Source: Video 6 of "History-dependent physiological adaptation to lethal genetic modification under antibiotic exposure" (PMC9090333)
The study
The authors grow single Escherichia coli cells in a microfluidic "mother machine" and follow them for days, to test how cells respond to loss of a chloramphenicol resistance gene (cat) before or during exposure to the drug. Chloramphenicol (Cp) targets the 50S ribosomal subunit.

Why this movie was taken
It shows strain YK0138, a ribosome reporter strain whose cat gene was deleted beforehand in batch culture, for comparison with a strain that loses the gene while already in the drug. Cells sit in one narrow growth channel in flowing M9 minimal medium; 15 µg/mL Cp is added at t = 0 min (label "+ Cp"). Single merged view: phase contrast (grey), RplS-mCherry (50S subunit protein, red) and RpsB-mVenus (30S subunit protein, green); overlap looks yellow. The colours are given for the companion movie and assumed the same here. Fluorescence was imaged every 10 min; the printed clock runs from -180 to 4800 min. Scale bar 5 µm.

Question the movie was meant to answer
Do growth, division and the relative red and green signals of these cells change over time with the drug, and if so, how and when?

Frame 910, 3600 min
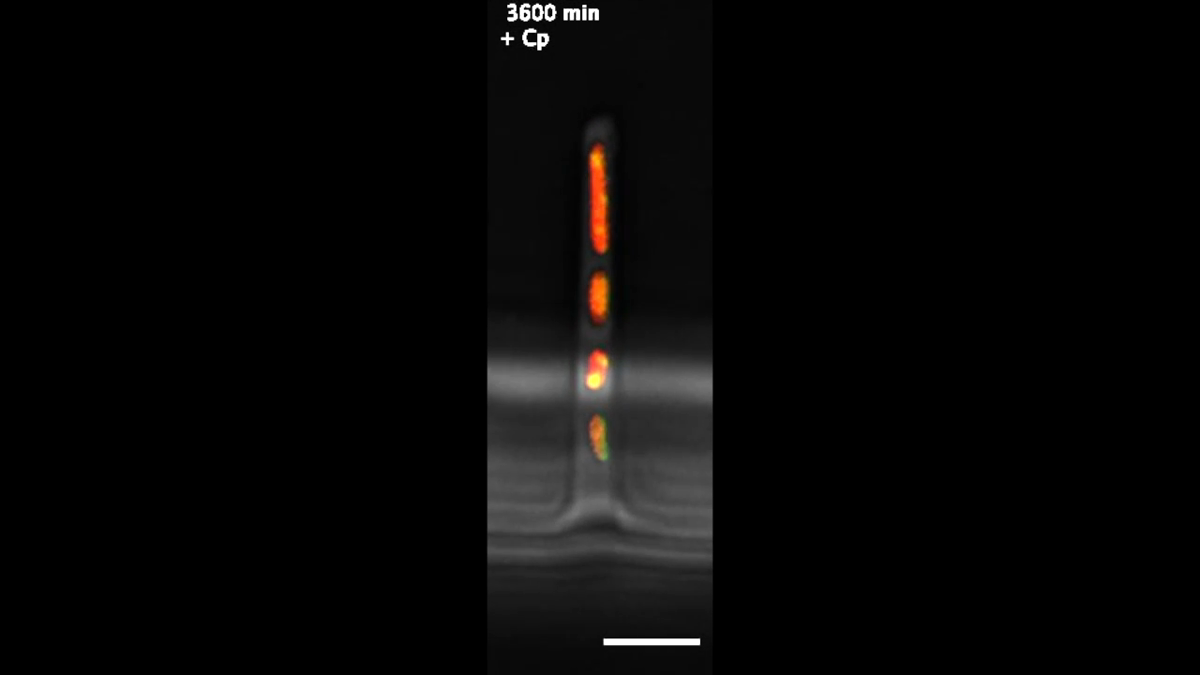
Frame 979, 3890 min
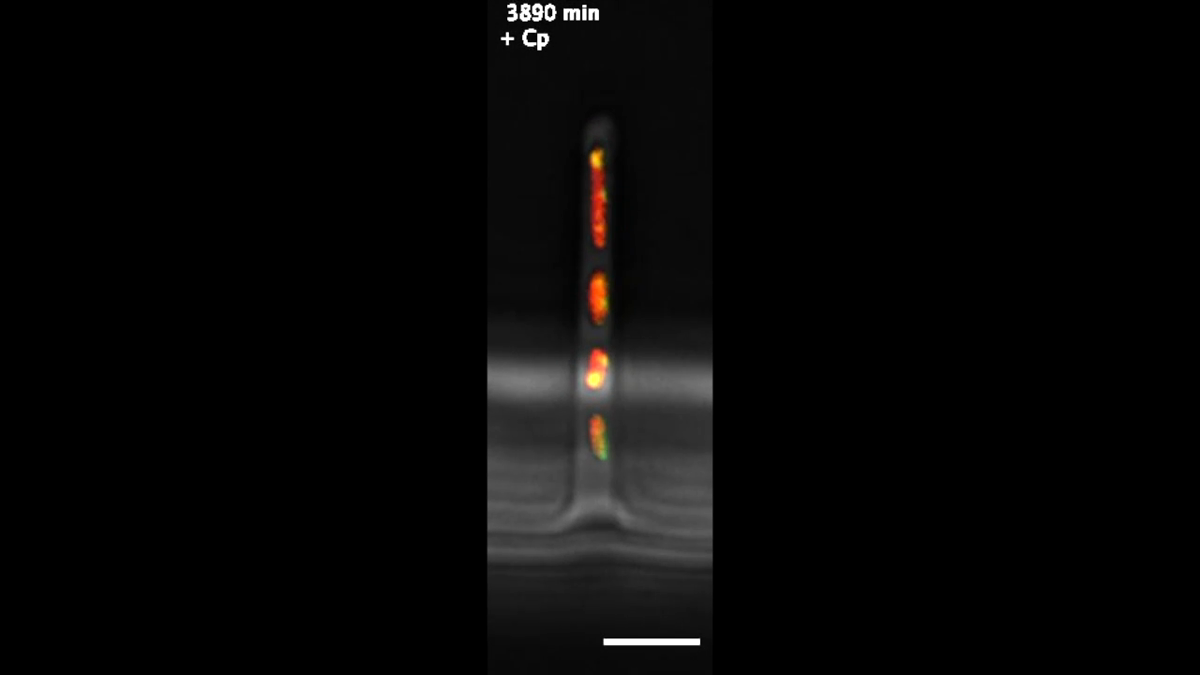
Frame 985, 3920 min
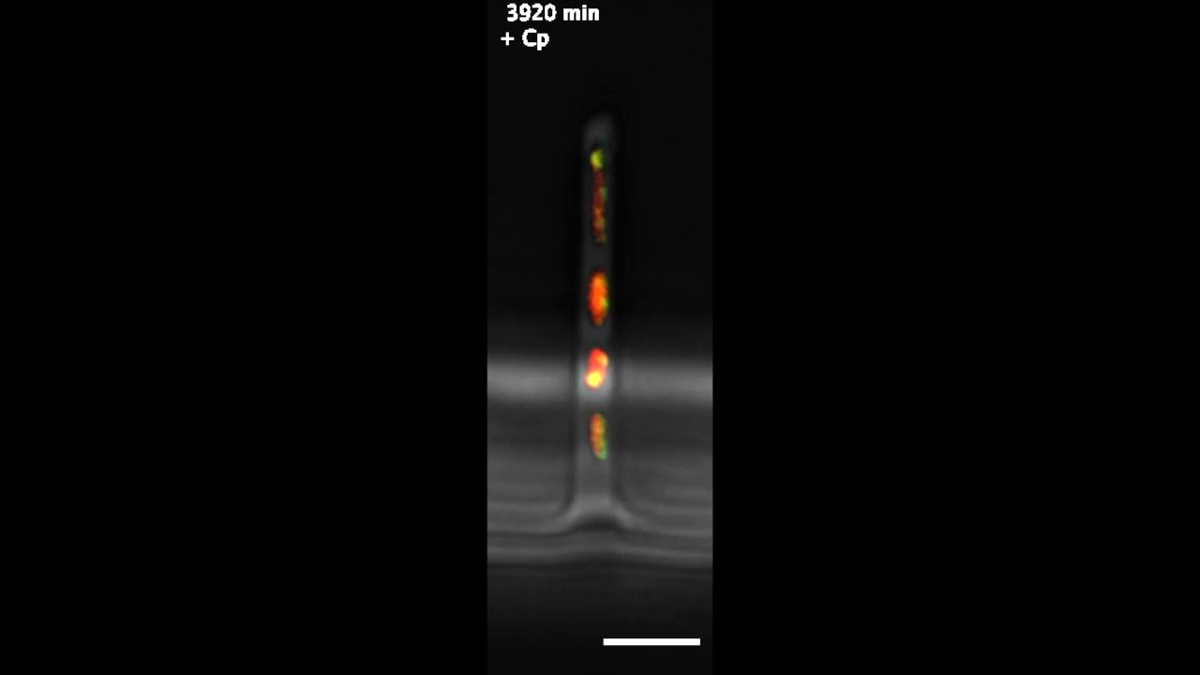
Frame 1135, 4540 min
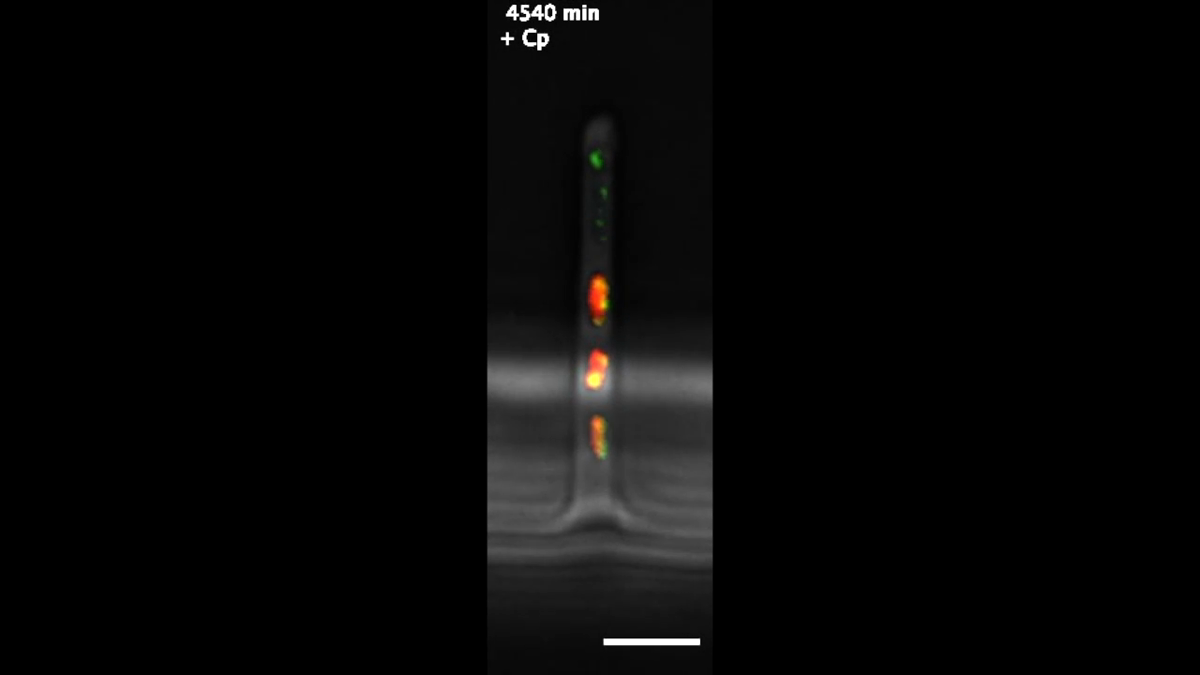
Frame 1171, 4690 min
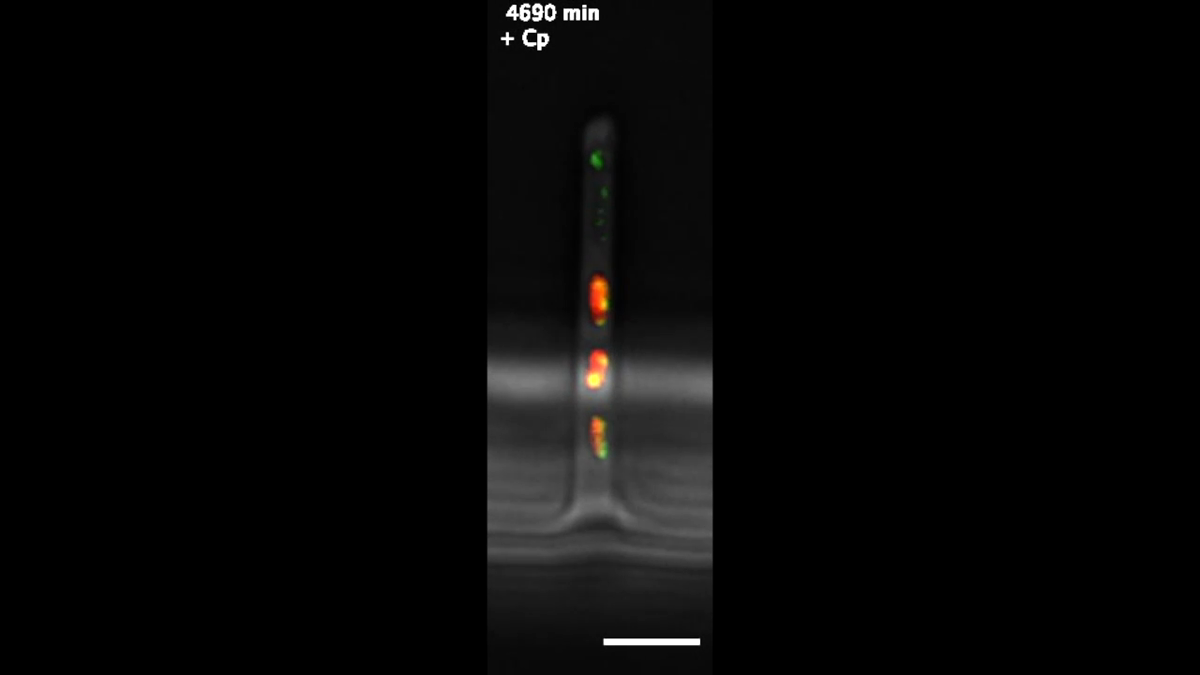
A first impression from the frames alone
The mother fails in about 100 min after some 65 h of arrest, while her neighbours persist. Seen: her body dims, narrows and turns speckled from about 3880 min. Only a thin remnant is left at 3920, and essentially no RplS-mCherry by about 3980. The other three keep their brightness, excluding field-wide focus, lamp or bleaching changes. Inference: a cell-autonomous envelope breach with a slow leak, or sudden proteolysis after loss of integrity. The fate differs between cells in the same channel despite similar drug exposure. Chloramphenicol is usually bacteriostatic, so late, abrupt, single-cell failure deserves attention. She is also the longest cell, the oldest-pole cell and one of the most mCherry-weighted, but one case cannot link these traits to death.

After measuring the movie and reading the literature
Drug-arrested bacterium abruptly empties while neighbours persist
After about 65 hours stalled by chloramphenicol, 1 of 4 E. coli cells in a channel began abruptly to lose both ribosome labels and emptied over about 100 minutes, leaving a few green specks, while the other 3 hardly changed; the cause is untested.

What cannot be tested here comes first: there is no permeability dye, washout, raw phase channel or unilluminated control, and there is one event in 1 of 4 cells. The only comparable movie gave none in 4 cells.

The event itself is real. After some 64.5 h in chloramphenicol the arrested, slowly shrinking cell at the closed end changed within one 10-min interval, at 3870 rather than 3880 min. Green fell from 72,994 to 41,402 (z = -14.7), and red began a near-exponential decline with a display time constant near 25 min. By about 3980 min body red was down 98.9% and green 84.5%, while the other three cells changed by at most 5.4%. Focus, lamp, bleaching and splicing cannot explain that.

The reader offered breach or proteolysis. I favour breach, about 70%. Emptied of red, the body no longer shows its dark phase outline, whereas a cell that merely digested its tags should stay dark. The low-red rim also brightened in the first interval while most red remained. Against this, the centre brightened gradually, the cap showed no clear phase step, and phase is recovered from a compressed, colour-merged blue channel. I therefore do not claim a complete one-step loss of phase darkness.

Two details extend the first reading. The cap lost 92.6% of its red but only 42.4% of its green, and stationary green specks remained; they may be insoluble RpsB-mVenus or autofluorescence. The polar focus also brightened for about eight hours beforehand, but is not a sufficient cause: a neighbour had an earlier comparable focus and persisted.

The source uses this movie to show that ribosomal balance is not recovered; the passages retrieved describe no cell death. Its figures for this strain give medians and ratio-growth points. It reports that only 69.3% of growth-halted lineages in a related experiment regrew after 72 h, so unequal survival is already implicit.

The nearest paper opened shows starved E. coli in the same kind of device failing singly by membrane damage, mostly between 42 and 106 h. Slow bulk killing by chloramphenicol is known, and illumination can reduce regrowth of arrested cells. What remains new is the 10-min drain record of two ribosomal reporters in one drug-arrested cell.

Conclusion: a well-resolved probable single death, a new case of a known kind, cause unknown. Survival curves from the authors' other channels, with dye and an unilluminated control, would settle it.

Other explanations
1. Sudden proteolysis inside an intact cell: 15%. For: the green foci could be protease-resistant aggregates, and the central phase change is gradual. Against: the body's dark outline is finally lost and the rim brightens early.
2. Degradation and collapse together, with no discrete breach: 10%. For: the cell was already shrinking. Against: abrupt onset, green z = -14.7.
3. Focus change or tilt of this cell: 2%. Against: permanent to 4800 min; neighbours and background steady.
4. Lamp, bleaching, rescaling or splice: under 1%. Against: neighbours change by at most 5.4%.
5. Prophage or other lytic programme: 2%. Against: no burst; protein synthesis is inhibited. Not tested.
Ultimate causes, which do not exclude the above: phototoxicity 25-35% (two colours every 10 min; illumination raised non-regrowth of starved cells at 60 h, without lysis; but 3 of 3 neighbours with the same light kept their signal). Polar aggregate 5-10% (cap brightens about 8 h before; but c3 carries an earlier comparable focus and persists).

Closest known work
Nearest: PMC10113371 (opened by keyword): 635 carbon-starved E. coli in a mother machine; membrane damage by propidium iodide, 5% dead by 42 h and 95% by 106 h; initial damage, size and cell-cycle phase do not explain lifespan. Same: arrested cells, late staggered membrane failure. Differs: starvation not drug, hourly imaging, dye entry not protein exit. Left as new: one cell's 10-min-resolved exit of two ribosomal reporters under chloramphenicol, with some green retained.
PMC5296603 (opened by keyword): chloramphenicol and similar drugs kill E. coli in bulk at low rates, faster with fewer rrn operons. Differs: CFU at 24 h, no single-cell death.
PMC13639054 (opened by keyword): starved cells in microfluidics almost all alive past 30 h; illumination increased non-regrowth at 60 h; no lysis seen. Differs: no drug.
PMC10953537 (opened by keyword): resistant E. coli under chloramphenicol; arrested cells intact about 30 h, one shown recovering. Differs: no death.
PMC9090333 (source): 69.3% regrowth of growth-halted lineages.

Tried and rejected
Focus, lamp, bleaching, drift and splices: rejected by neighbour and background controls. Repeated frames from frame-rate conversion exist, so adjacent equal values are not independent and the z values are approximate.
A full one-step loss of phase darkness: my first reading, now narrowed, because the column profiles show a step at the rim but gradual change at the centre.
A second ghosting event in Video 4: not found; the jump near 4170 min affects all cells and background and is technical.
Polar focus as sufficient cause: rejected, c3 survives with one.
Length, old pole or red/green ratio as causes: untestable with n = 1.
Searches for single-cell death under long chloramphenicol found no direct match, but cover only open titles and abstracts.

